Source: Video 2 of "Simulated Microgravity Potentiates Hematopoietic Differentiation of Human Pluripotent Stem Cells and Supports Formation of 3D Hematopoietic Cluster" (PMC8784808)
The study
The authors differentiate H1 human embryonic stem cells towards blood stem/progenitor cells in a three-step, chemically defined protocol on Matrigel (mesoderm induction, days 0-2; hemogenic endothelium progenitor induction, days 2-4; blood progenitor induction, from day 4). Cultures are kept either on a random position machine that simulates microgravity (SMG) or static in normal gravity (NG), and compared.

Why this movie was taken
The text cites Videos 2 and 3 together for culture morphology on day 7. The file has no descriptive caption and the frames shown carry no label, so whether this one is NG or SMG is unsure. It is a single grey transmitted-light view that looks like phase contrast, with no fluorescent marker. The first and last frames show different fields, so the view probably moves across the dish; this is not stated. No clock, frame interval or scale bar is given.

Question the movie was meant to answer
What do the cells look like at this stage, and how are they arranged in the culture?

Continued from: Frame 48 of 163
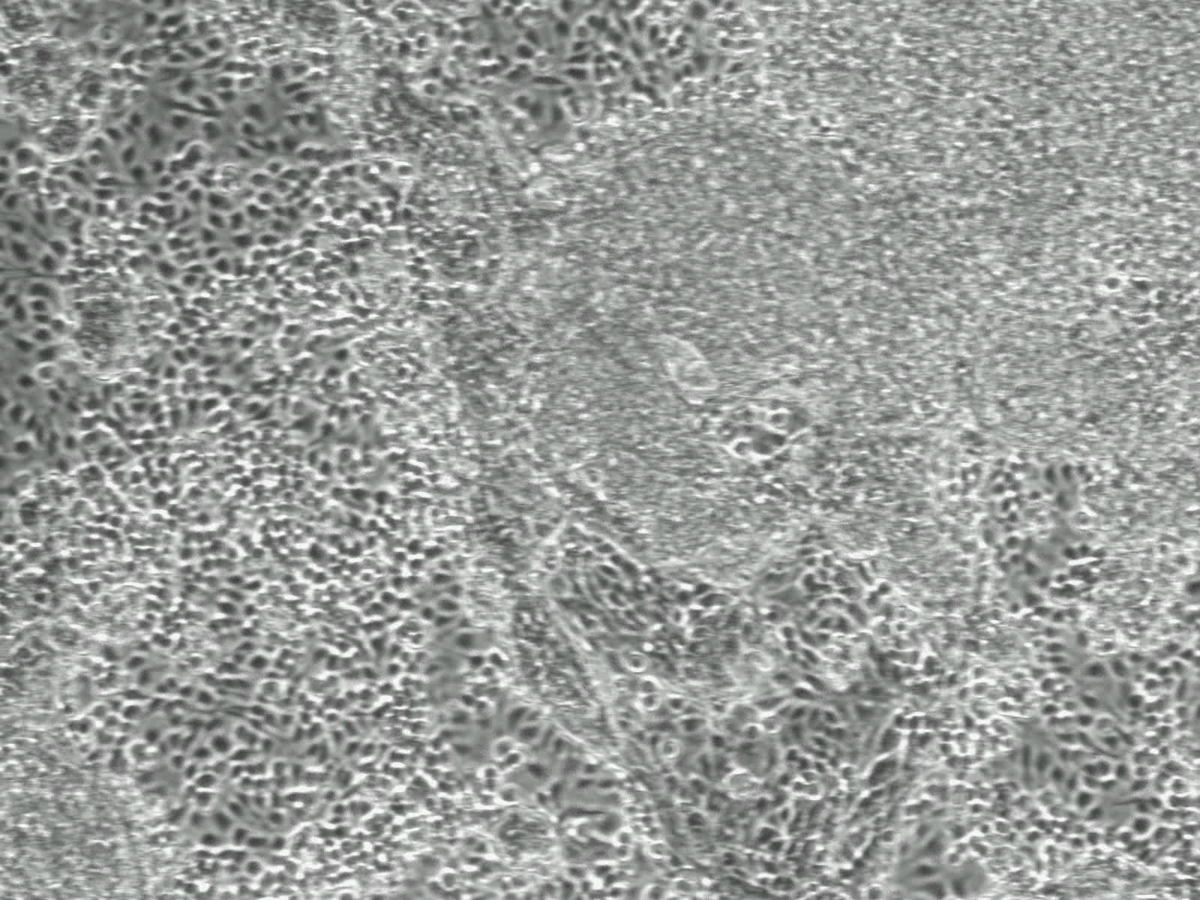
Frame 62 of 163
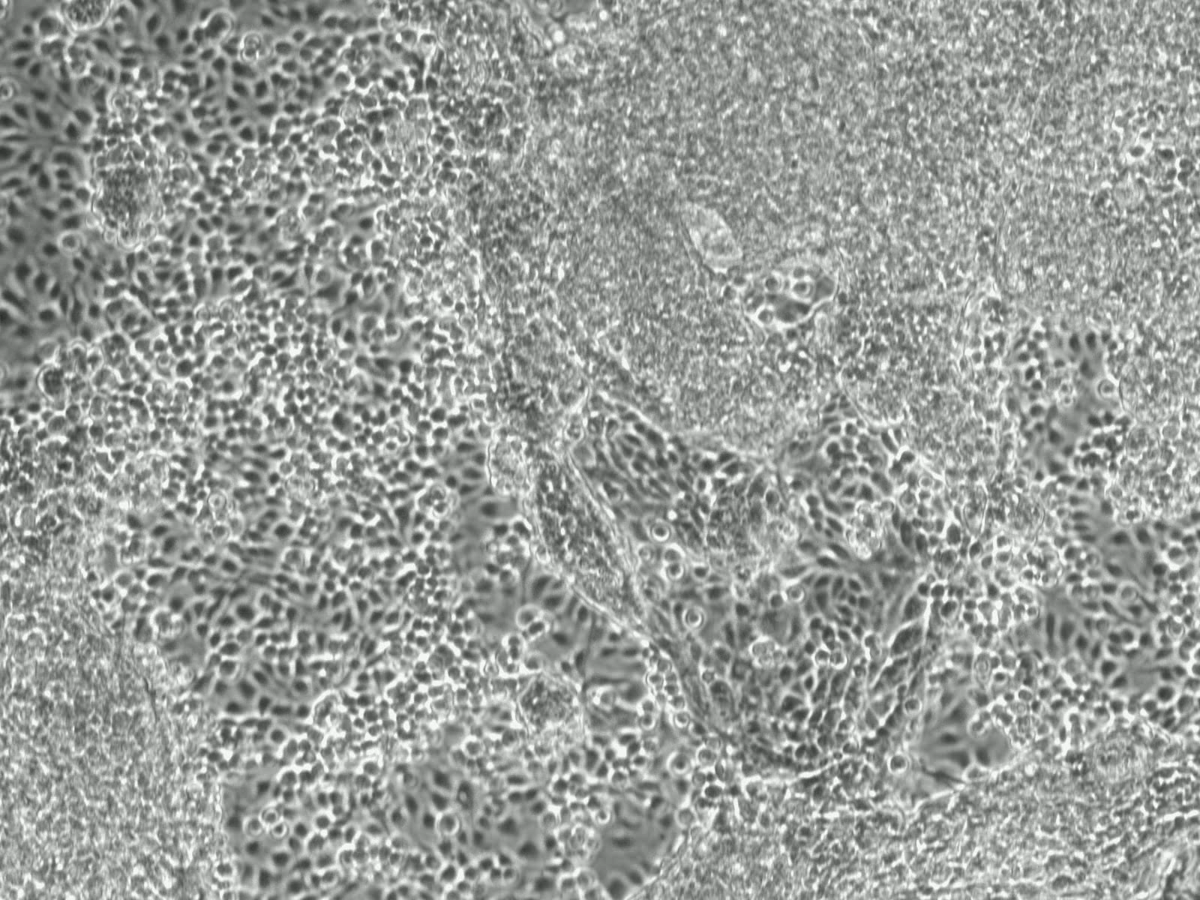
The culture keeps its arrangement: clusters, flat cells and mound edges stay fixed relative to one another, with no visible division or detachment. The view pauses here while focus shifts slightly, then slides to neighbouring growth.

During the pause, the narrow ridge and a small swelling beside the aligned cells turn from haze into tightly packed small cells. Both are probably low, multilayered heaps, with the ridge bounded by long borders, perhaps of stretched or folded sheet. Grape-like clusters and single, ring-edged round cells sit among or over the spindle cells, as loosely held blood progenitors might.

The newly exposed growth shows elongated cells curving along the edge of another dense mass, with nearly bare, thinly covered windows beside it. Such alignment probably reflects tension or confinement by neighbouring colonies. In the cobblestone-like region, separate ring-edged cells are scattered among the compact cells, so rounding is present there, but the extent and identity remain unproven.

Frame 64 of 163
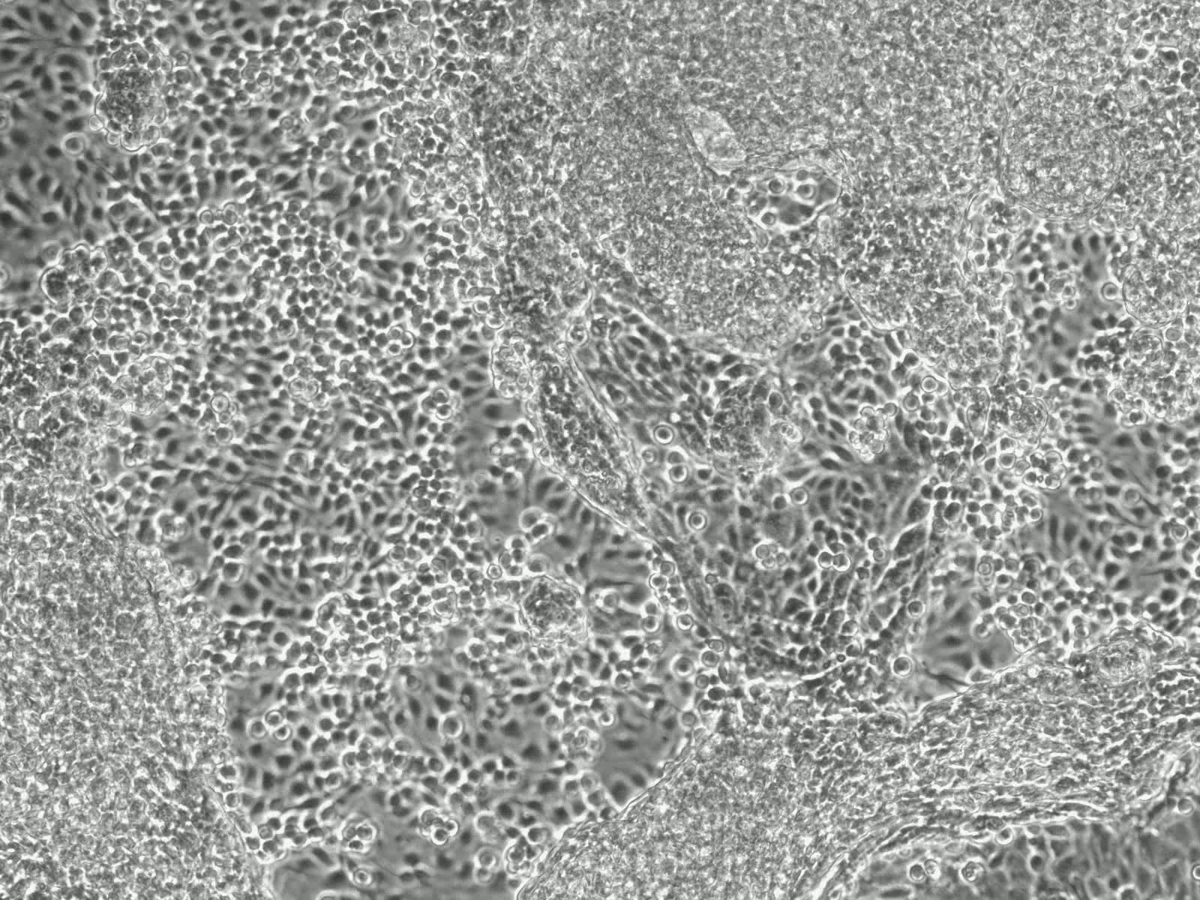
The culture makes no visible biological change: round cells, clusters and flat cells slide together, and the tight doublet among the aligned cells stays joined. As the slide slows and the cells become crisp, the cobblestone-like region again shows two cell states. Part of it looks like closely fitted polygonal cells within the sheet, while broad bands are crowded round cells with separate outlines, as would be expected if many adherent cells have loosened their junctions, though crowding alone could also make cells compact. Because these bands look just as they did before the slide, the cells have not rounded up in the meantime.

Round cells also line the outer margin of the narrow ridge like beads and gather around the nearly bare windows. They may have arisen at these borders or simply lodged there. A small, compact aggregate nearby has its own sharp outline, so its cells probably cohere as a miniature mound. At the newly exposed edge, stretched-looking layers separate dense growth from another thin patch carrying a few round cells, repeating the mosaic.

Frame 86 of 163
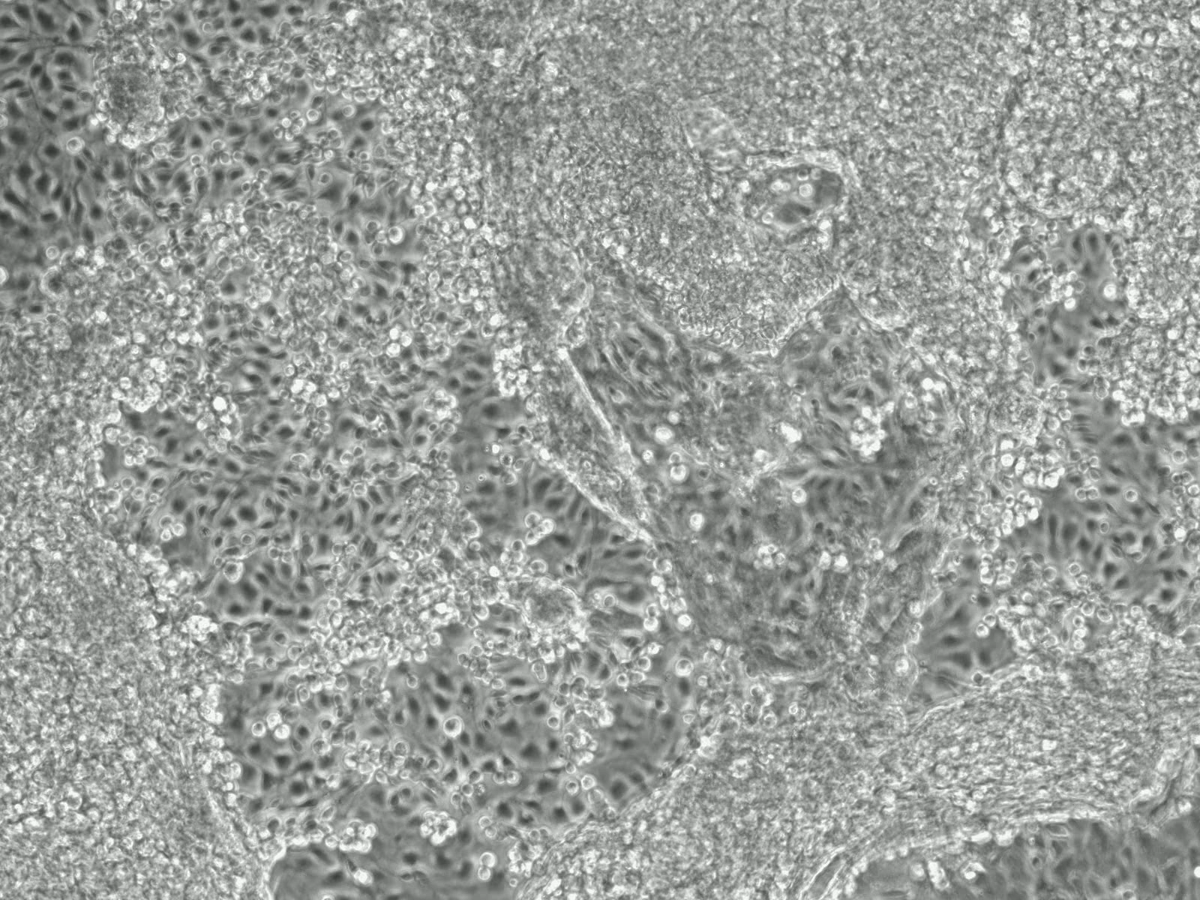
The cells hold their places, with no visible division, detachment or migration; the tight doublet is still joined. A deep focal sweep, first through the ridge cells and then past the sheet to the opposite side, separates the layers. The round cells' sudden brightness is a focus effect, because tall, spherical cells act as small lenses, so it does not mean they rounded up or died.

In the cobblestone-like region, flat, elongated cells now show between bands and clusters of bright spheres. This refines my frame 64 note: compact adherent cells form much of the floor, and the rounded cells are probably perched on it in patches, as emerging blood progenitors might be. The pocket in the mound likewise holds several spheres over a flat floor.

Dense growth also looks mixed. Some masses beside the thin patches are studded with bright spheres, whereas the central mound stays finely granular, so it is probably a more cohesive tissue. The narrow ridge's long borders stay sharp as its cells blur, perhaps because its edges are anchored low.

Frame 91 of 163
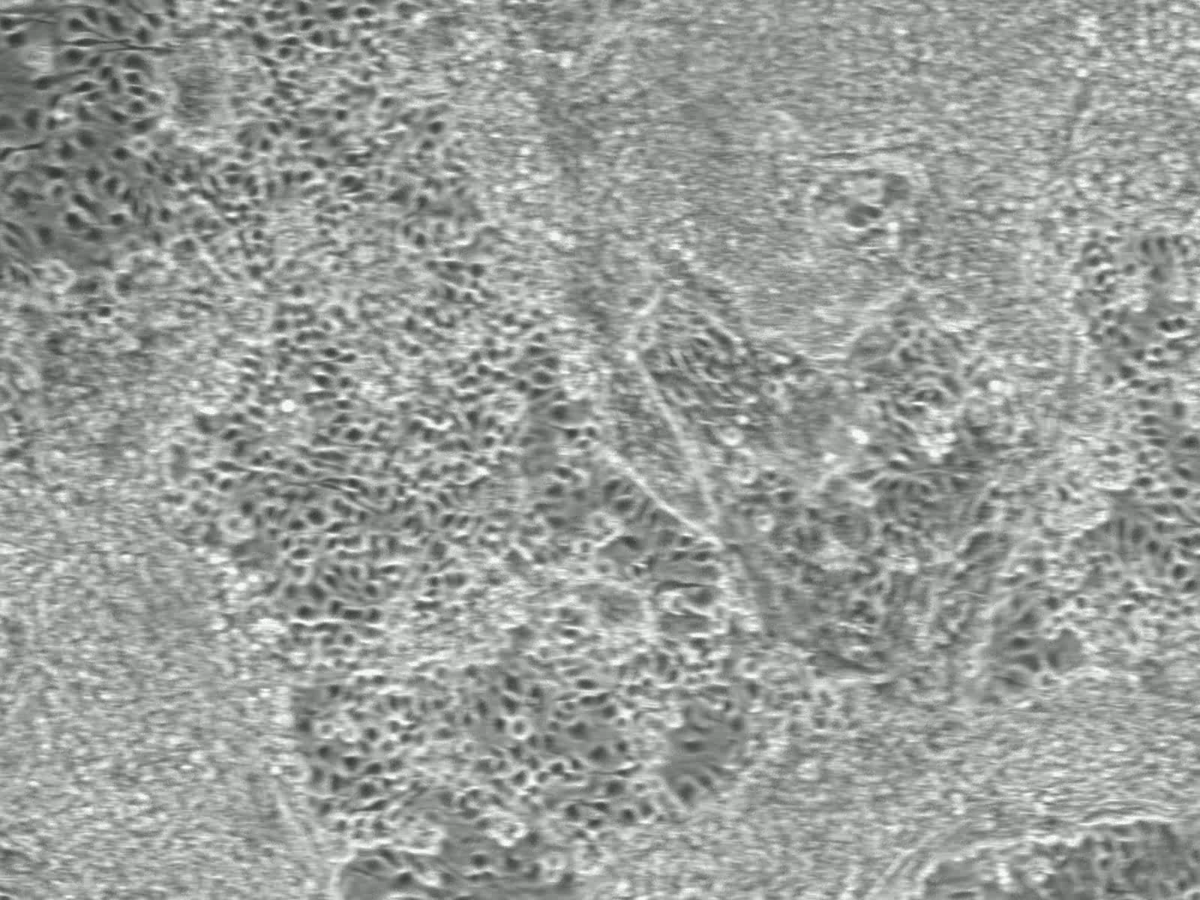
The culture makes no visible biological change. It holds still, focus jumps back most of the way to the adherent layer, and the final smear is the dish sliding. Many of the bright spheres turn into grey rings or haze without moving, which confirms that their earlier brightness came from focus rather than rounding up or death. Some clusters on the mound and ridge margins stay bright, as expected if focus has not fully returned and these cells stand tallest.

With the sheet crisp, the cobblestone-like region proves to be floored almost throughout by compact, plump or elongated cells, each with its own outline. They continue beneath and between the clusters, so the rounded cells probably form a patchy upper population over a living adherent layer. In related cultures, such a layer can include hemogenic endothelium and supporting stroma, but no marker tests that here.

One small window I called nearly bare is better described as sparsely covered: elongated cells fan inward from its edge, probably spreading where there is more room. Inside the central patch, compact cells lie among fine-textured, hazy areas, perhaps thin overlying growth.

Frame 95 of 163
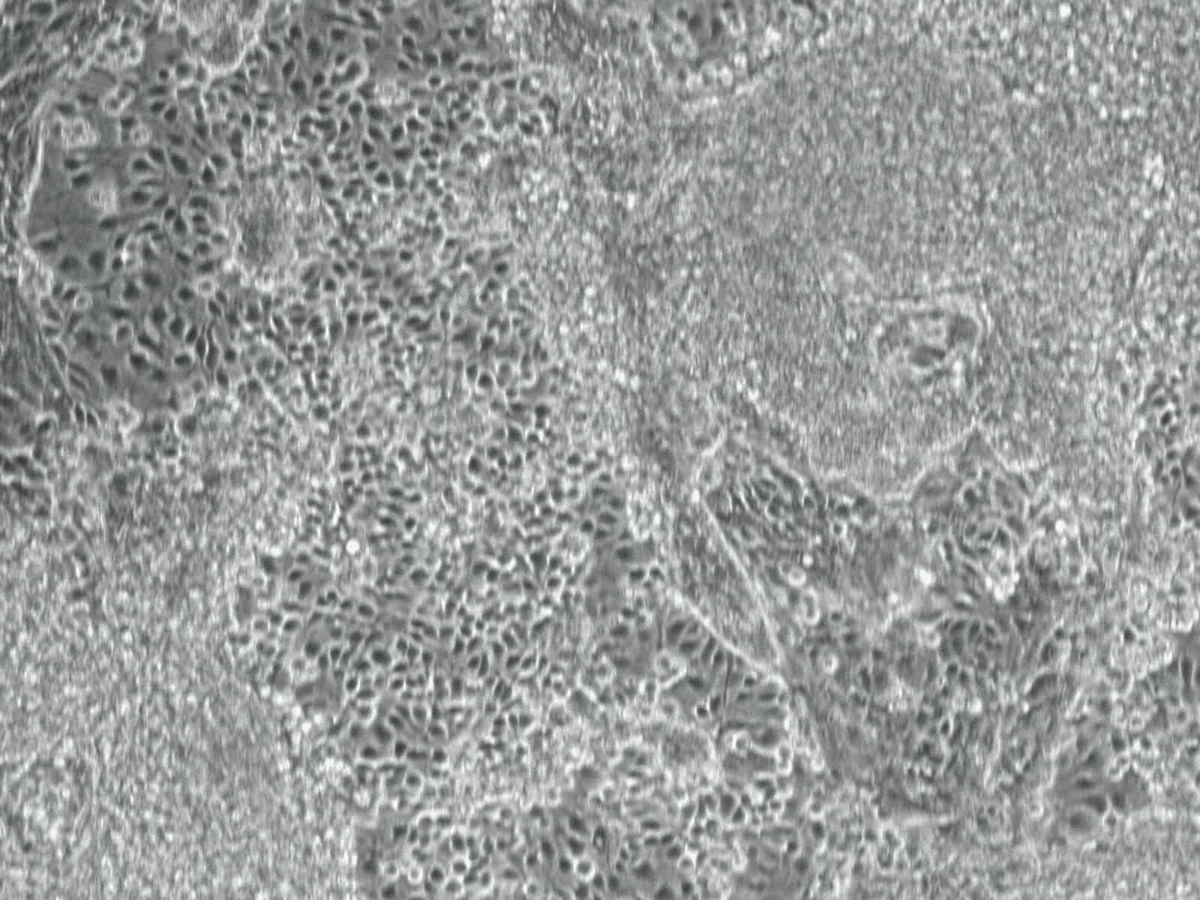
The culture again shows no division, detachment or migration: the dish stops briefly, then slides, and round and flat cells travel together.

The pause shows how the sheet meets the narrow ridge. Elongated cells stand side by side, roughly perpendicular to one of its long borders, like a palisade, and a few thin, dark strands run among them. These cells are probably anchored at the ridge edge and pulling on it, or spreading out from it. Either would fit the earlier idea of a border held taut and low, although alignment alone does not measure tension. Round cells sit singly, in pairs and in clusters over the same flat floor, consistent with a loosely held upper population.

The thin patch that now comes fully into view is sparser: well-spaced, flat polygonal and tapered cells, with ring-edged round cells scattered singly and in a few tight groups, bounded by a sharp rim, beyond which cells stream parallel to it. Rounded cells are therefore much thinner on the floor here than in the cobblestone-like region, perhaps because local density or differentiation stage differs.

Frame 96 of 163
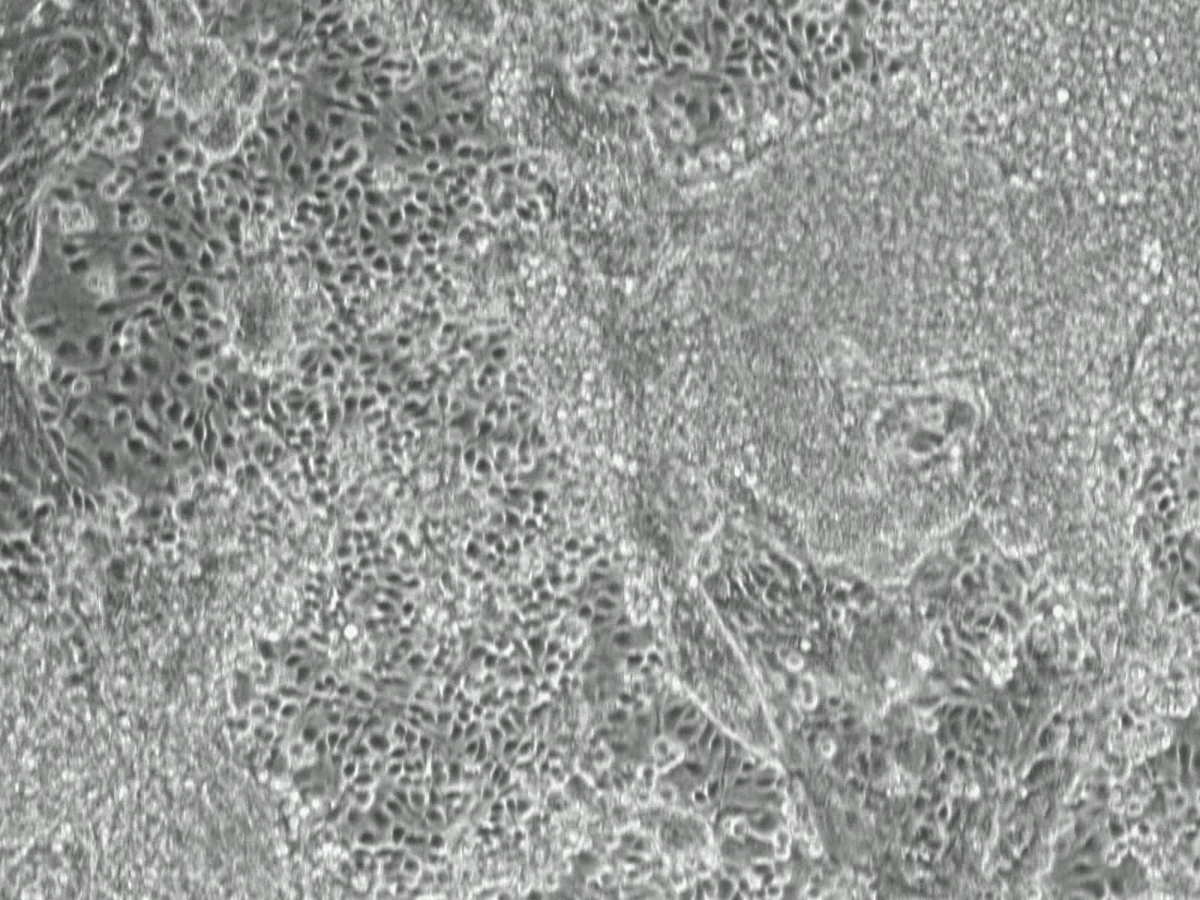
The culture shows no biological change in this single step. The dish slides a little further, and the round cells, clusters, palisade cells and still-joined doublet all keep their neighbours.

Growth already passed earlier comes back into view and helps define the central mound. On its far side lies another sheet of plump to elongated, separately outlined adherent cells, with round cells strung along the mound's rim. The mound is therefore bordered by adherent sheet on at least two sides, probably as a cohesive colony-like tissue, and round cells gather at both margins. They could be emerging there, where cells have room to loosen from their neighbours, or simply lodging against a raised edge.

Beside the sparse patch, elongated cells and long borders curve into a whorl next to a compact, lobed aggregate. This extends the parallel streaming noted earlier and probably reflects cells aligning around an obstacle, or layers folded by contraction. Neither arrangement identifies blood cells.

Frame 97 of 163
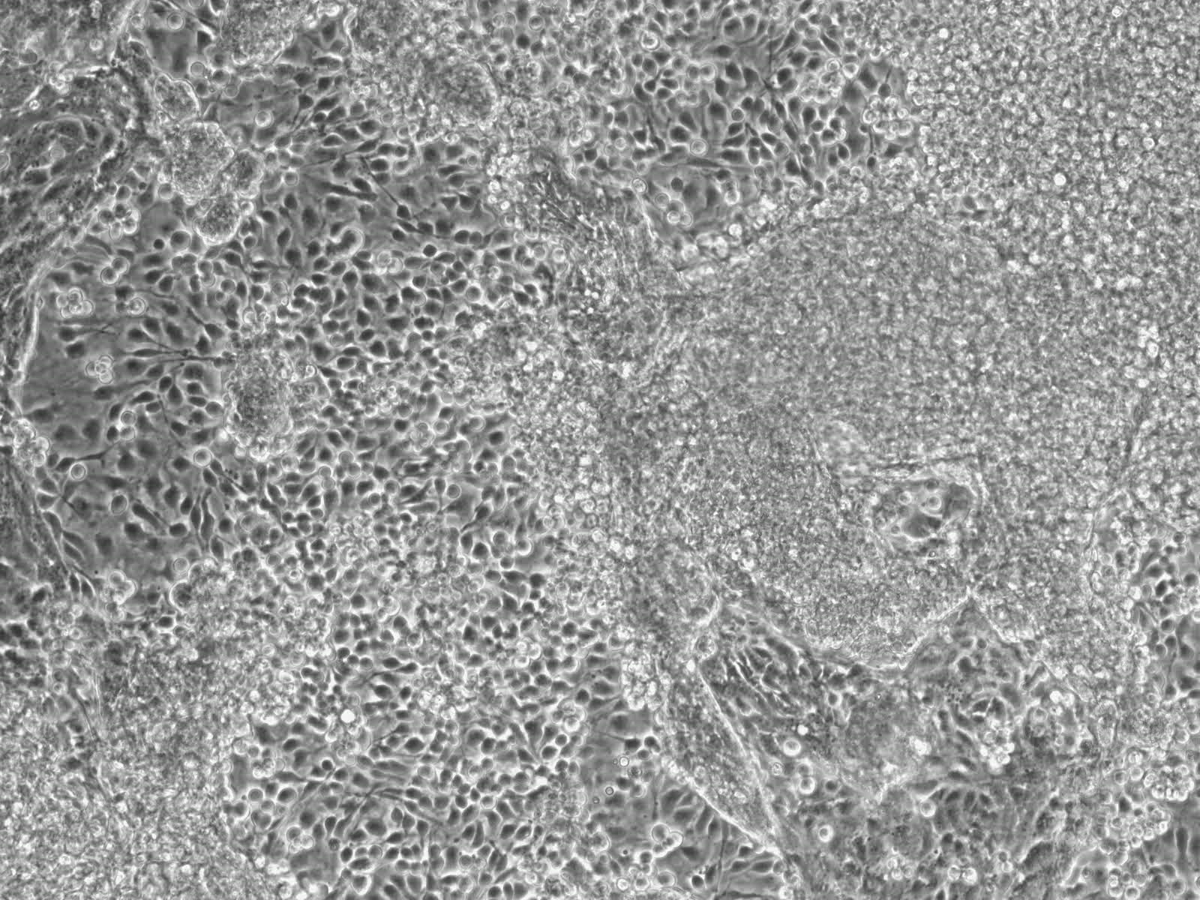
The culture does not change biologically in this step. The dish slides a little further and nearly stops, and cells that had been smeared become crisp while keeping the same neighbours.

The sharper view shows how the rounded cells of the sparse patch are grouped. Ring-edged round cells are scattered through it singly, in pairs and in tight groups of about three to six, lying over or between adherent cells. Groups this small could be the progeny of one or two rounded cells that stayed together, as early blood progenitors might, or simply cells that adhered.

Many adherent cells there are teardrop-shaped with long, thin processes, some converging on a small granular aggregate. They are probably crawling out from it or pulling on it, and may be stromal or endothelial.

Beyond the central mound, dense growth resolves into a broad expanse of packed, separately outlined round cells, whereas the mound itself stays finely granular. These therefore look like two distinct kinds of thick growth.

